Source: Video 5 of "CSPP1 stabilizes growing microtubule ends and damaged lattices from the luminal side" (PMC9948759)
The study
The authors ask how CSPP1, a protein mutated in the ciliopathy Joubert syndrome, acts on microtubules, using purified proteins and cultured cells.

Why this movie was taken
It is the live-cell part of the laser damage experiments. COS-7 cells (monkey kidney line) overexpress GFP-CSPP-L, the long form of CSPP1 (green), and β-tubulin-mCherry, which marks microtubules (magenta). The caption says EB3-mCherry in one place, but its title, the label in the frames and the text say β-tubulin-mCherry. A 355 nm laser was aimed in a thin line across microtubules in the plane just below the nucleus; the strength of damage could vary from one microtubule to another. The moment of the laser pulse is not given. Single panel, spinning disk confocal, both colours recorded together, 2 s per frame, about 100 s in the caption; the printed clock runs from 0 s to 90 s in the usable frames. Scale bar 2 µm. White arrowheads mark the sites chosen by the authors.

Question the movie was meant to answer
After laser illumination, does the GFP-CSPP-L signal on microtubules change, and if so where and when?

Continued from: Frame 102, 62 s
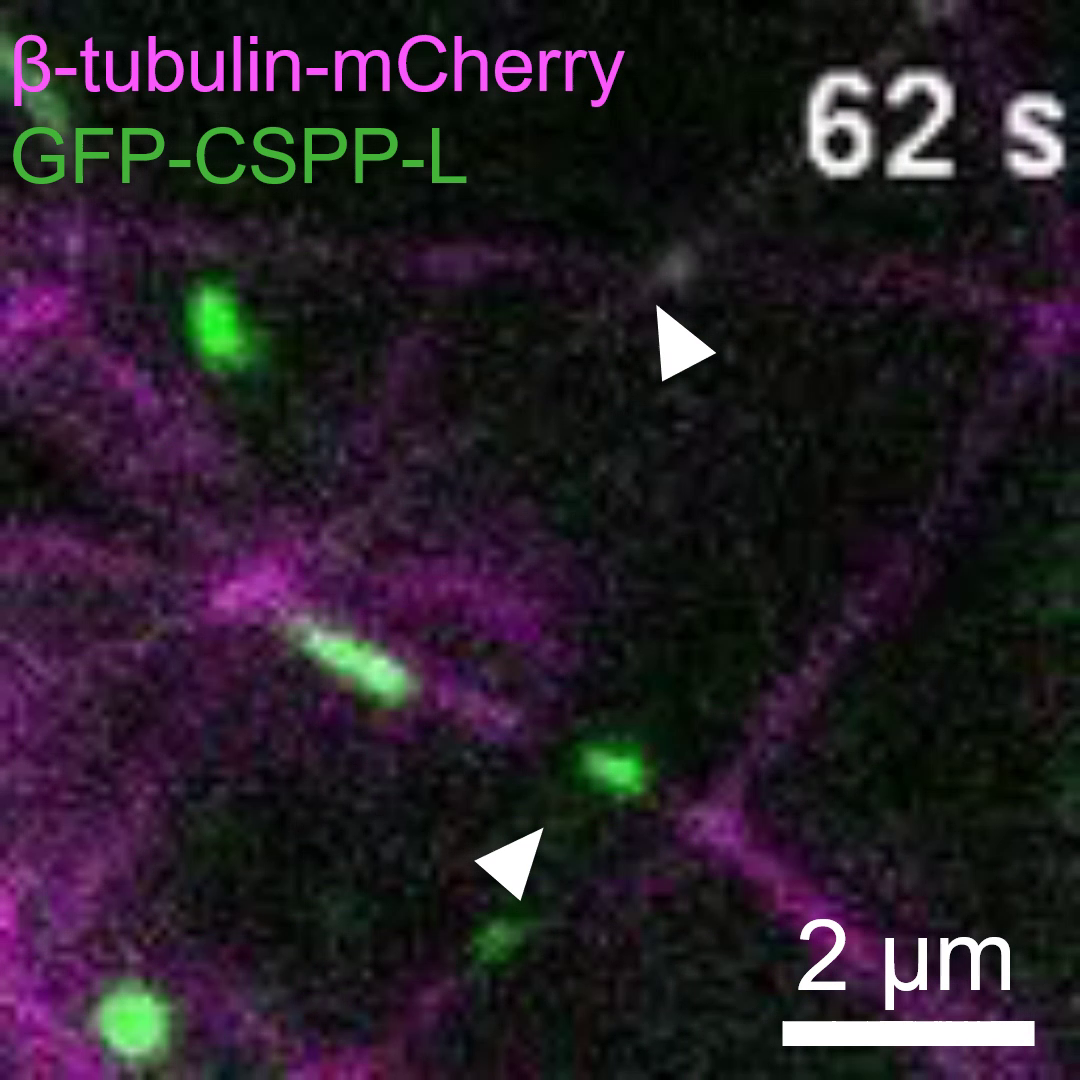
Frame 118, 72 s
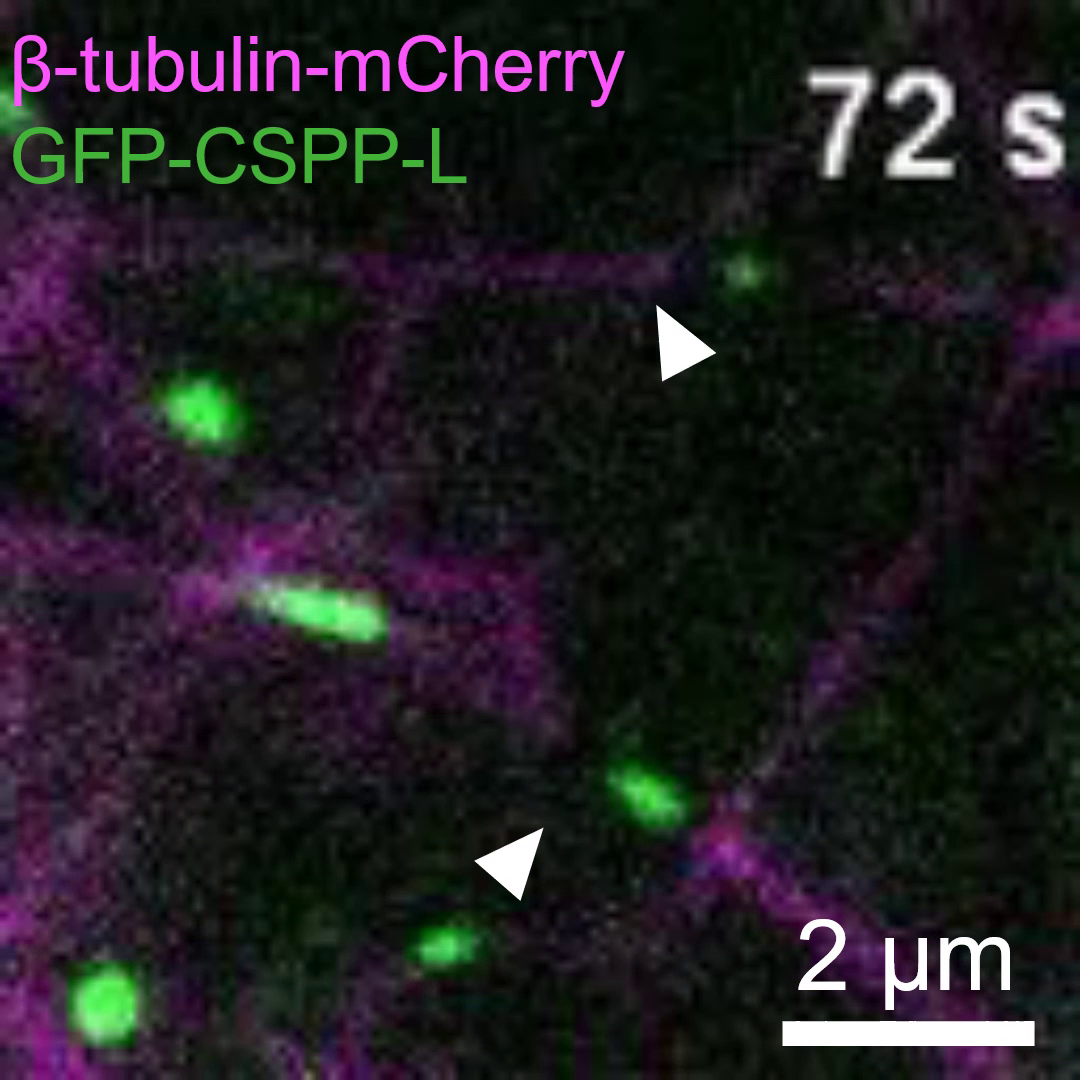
CSPP-L brightens at the third likely injury, on the unarrowed microtubule just past the lower site. The spot seen at 62 s roughly triples by 66-68 s, then levels off as a short rod about 0.5 µm long, at the laser-facing end of the clear tubulin signal. At 64 s a faint tubulin thread still links it to the lower track beyond the gap. Capture on damaged lattice fits, but so fast a rise could also be entry into focus.

At the lower site, CSPP-L persists without further gain and moves about 0.35 µm with the far tubulin edge. The older stretch behind it backs up about 0.4 µm by 64 s, then wavers. This widening separation argues further against one taut shaft, and the reversal argues against steady motor-driven sliding.

At the upper site, the CSPP-L spot shifts about 0.5 µm along the track, mostly at 64-68 s, and brightens, though it stays much fainter than the lower one. Tubulin spreads across the original gap by 66 s, all along it rather than as an advancing tip, while about 1 µm of tubulin beyond the spot is lost, more than bleaching explains. Sliding of the whole damaged region, or another microtubule entering focus, could explain this. By 72 s a dark space separates the spot from the near-side track, so lattice repair is not established.

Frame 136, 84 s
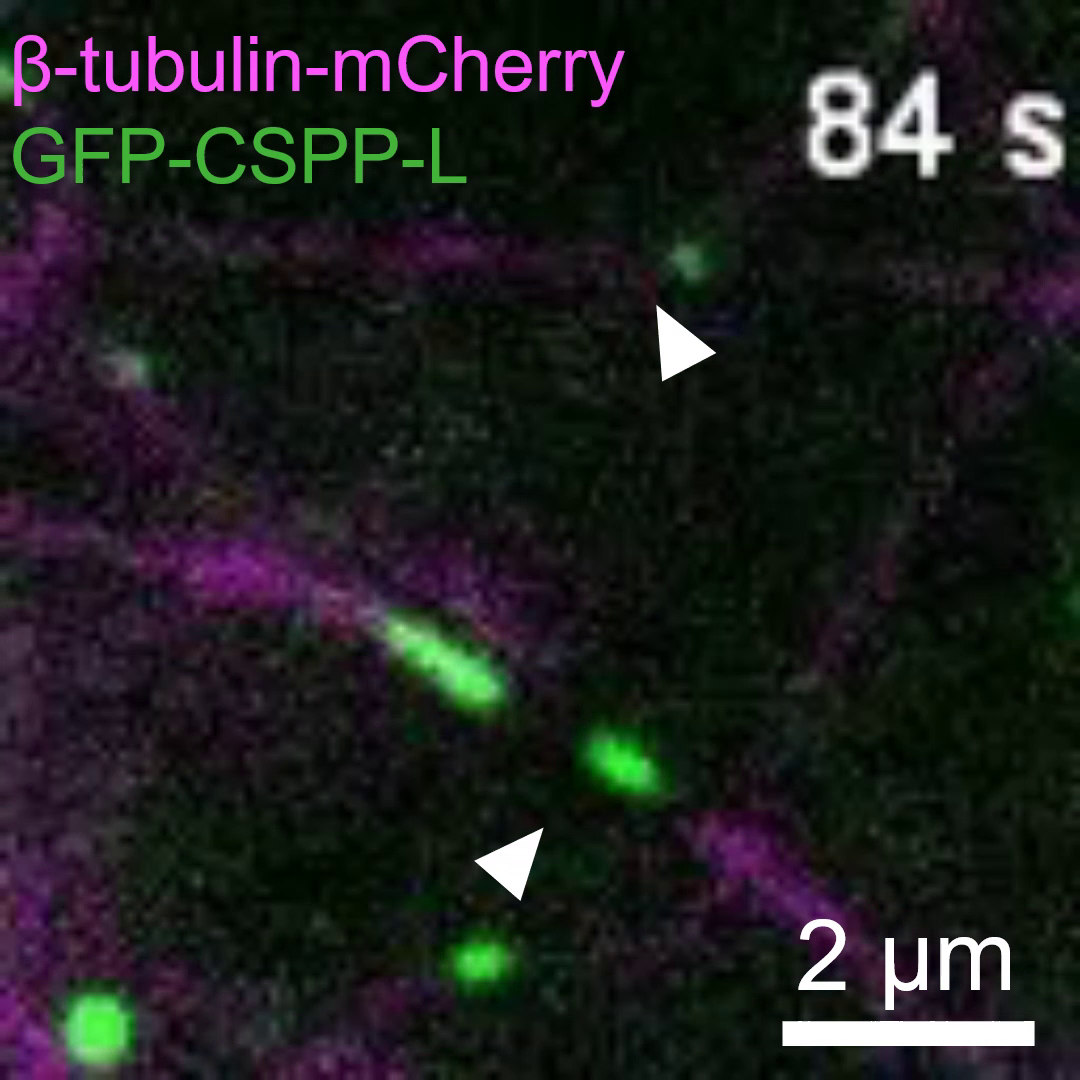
CSPP-L is retained at all three presumed injuries while the microtubules carrying it move and straighten. The older CSPP-L stretch slides about 1.1 µm toward the lower damage spot and swings by about 20°, as the spot itself retreats about 0.3 µm toward it. A clear tubulin track runs into the back of the stretch and little tubulin lies beyond it by 84 s, so the stretch now sits at the laser-facing end of a near-side microtubule. The stretch, the spot and the far tubulin segment lie nearly in line. A buckled but continuous shaft relaxing would explain this; separate pieces lining up remain possible. The dark space between spot and far tubulin also widens, weakening the idea that the spot rides only on that segment.

The upper CSPP-L spot returns about 0.45 µm, mostly after 78 s, reversing its earlier shift and favouring sliding or bending over growth. It remains faint. The third spot swings by more than 0.5 µm at 74-80 s but persists and brightens slightly, supporting retention on a mobile shaft.

The loose stretch dims step by step from 74 s and shrinks to a small point by 80 s while moving, more likely by tilting and leaving focus than by releasing CSPP-L.

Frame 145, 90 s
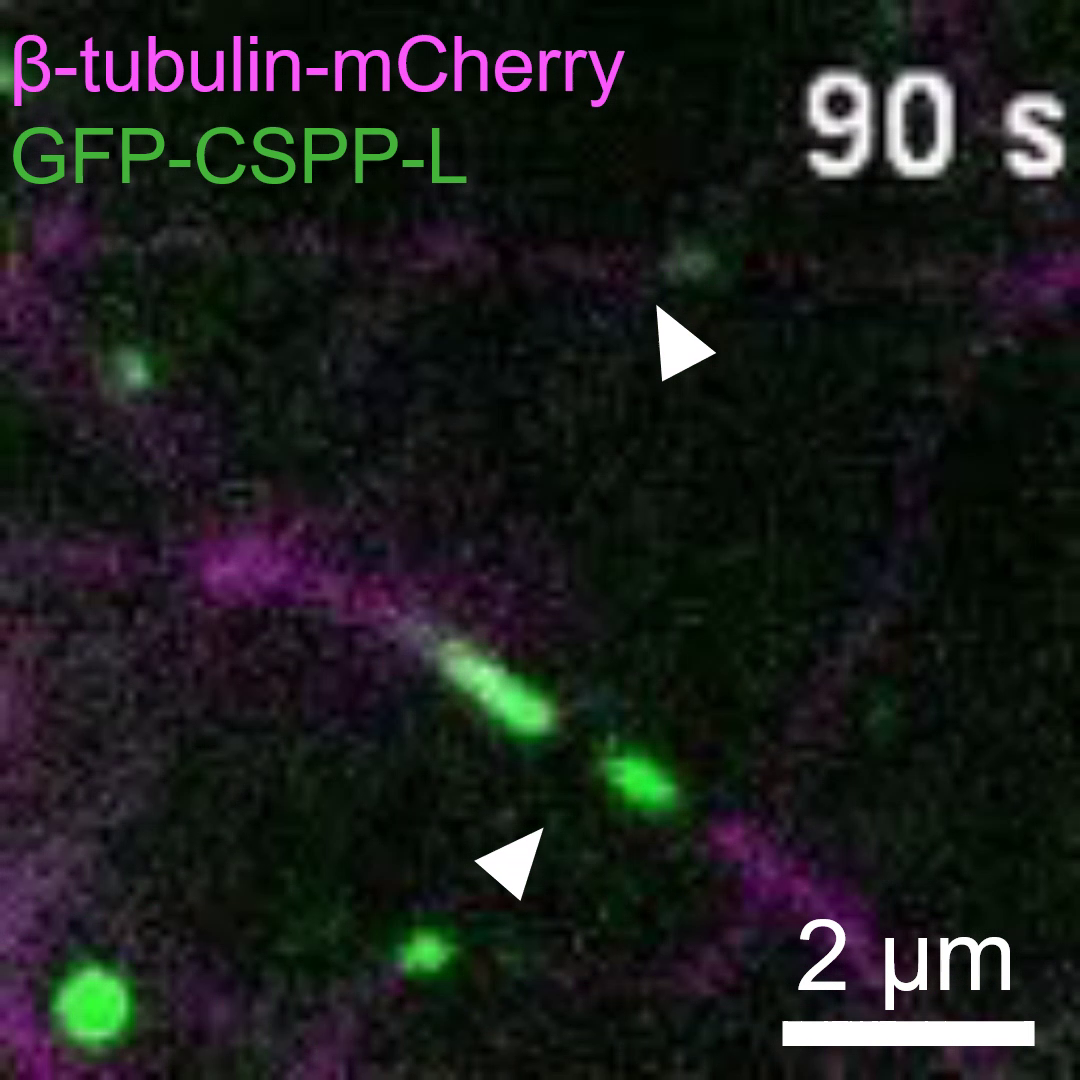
CSPP-L remains bound at the lower damage site to the end of the recording, about 80 s after the inferred pulse. The older CSPP-L stretch behind it slides another 0.4-0.5 µm toward the spot at constant length, mostly by 88 s, while the spot barely moves. Near-side tubulin ends at the tip of this stretch and advances with it, so the bare space before the spot shrinks from about 0.7 to 0.4 µm. A straight, rigid shaft could not shorten like this, so separate pieces or out-of-plane bending fit better than a buckled shaft straightening. The spot and far tubulin edge shift only about 0.15-0.2 µm, still roughly together.

At the upper site, CSPP-L stays in place but dims at 90 s as nearby tubulin also fades, so focus or bleaching may explain it better than release. The third spot persists with flicker and swings again at 90 s.

Overall, CSPP-L gathers at presumed injuries after variable delays and persists. The lower tubulin gap stays open; faint tubulin remains in the original upper gap, but the track beyond its spot is dark. This movie therefore supports recruitment and retention, not completed repair.

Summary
Microtubules normally exchange tubulin at their ends, while the shaft stays closed. In other work, damaged shafts can break or be refilled with new tubulin (PMC7280784). Here CSPP-L starts on a few stretches of about 1 µm and leaves the future damage sites bare (0-8 s). Tubulin signal then disappears from aligned places on several microtubules between 8 and 10 s, the likely laser pulse. CSPP-L appears at the lower arrowed site by about 18-20 s, forms a compact spot by 26 s, and grows into a short rod whose signal levels off by about 54-58 s. It appears weakly at the upper site from 48-50 s, and on an unarrowed microtubule just past the lower site from 62 s. All three signals remain at 90 s, though the upper one stays faint. Meanwhile the microtubules slide back and forth, bend and move in and out of focus. CSPP-L probably captures edges or lumen exposed by damage; in other work CSPP1 binds inside the lumen (PMC12170345) and is also enriched at microtubule ends after laser ablation (PMC11492122). The lower tubulin gap stays open. Tubulin enters the original upper gap by 66 s, but tubulin beyond it is lost, so sliding may explain this. Repair is not shown, and neither is whether each shaft was cut or only bleached and weakened.

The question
Yes: CSPP-L signal rises locally after the inferred pulse, at the lower site within 8-10 s, at the upper site after about 40 s and at a third presumed injury after about 52-54 s. The sites were bare at 0 s and still empty at 14 s. The 26, 50, 62, 72 and 90 s frames show the gain and its persistence. Because there was no earlier CSPP-L there, recovery from bleaching cannot explain it. The movie answers the question partly: location and order are clear, but pulse time is inferred, only three sites respond, the upper signal is weak, the third may partly reflect entry into focus, and there is no undamaged control or direct measure of lattice damage.

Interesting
1. CSPP-L arrives after very different delays, about 8 to 54 s. Binding may depend on how far each wall has opened, or on when a cut end stalls. Moderately sure of the first two delays, less of the third because of focus, and unsure of the cause. Test: vary laser dose on purified microtubules and image gaps by cryo-electron tomography.

2. Tubulin edges at the lower site do not retreat rapidly, even before CSPP-L is visible there: the near edge withdraws about 0.4 µm in 4 s and then swings back and forth. In vitro with tubulin alone, most freshly severed plus ends shrank back to their seeds (PMC7280784). The shaft may survive as bleached lattice, or its ends may be stabilised, perhaps by CSPP-L too sparse to see. Fairly sure of the slow edges, unsure why. Test: damage cells lacking CSPP1, and use a dye that resists the pulse.

3. An older CSPP-L stretch slides at nearly constant length, moving about 1.6 µm between 50 and 62 s and closing to about 0.4 µm from the lower spot by 90 s, where it sits at the laser-facing end of near-side tubulin. A motor may push a coated microtubule, or a loosened shaft may relax. Sure of the movement, unsure of the mechanism. Test: speckle-label tubulin, image in 3D, and inhibit dynein or kinesin-1.

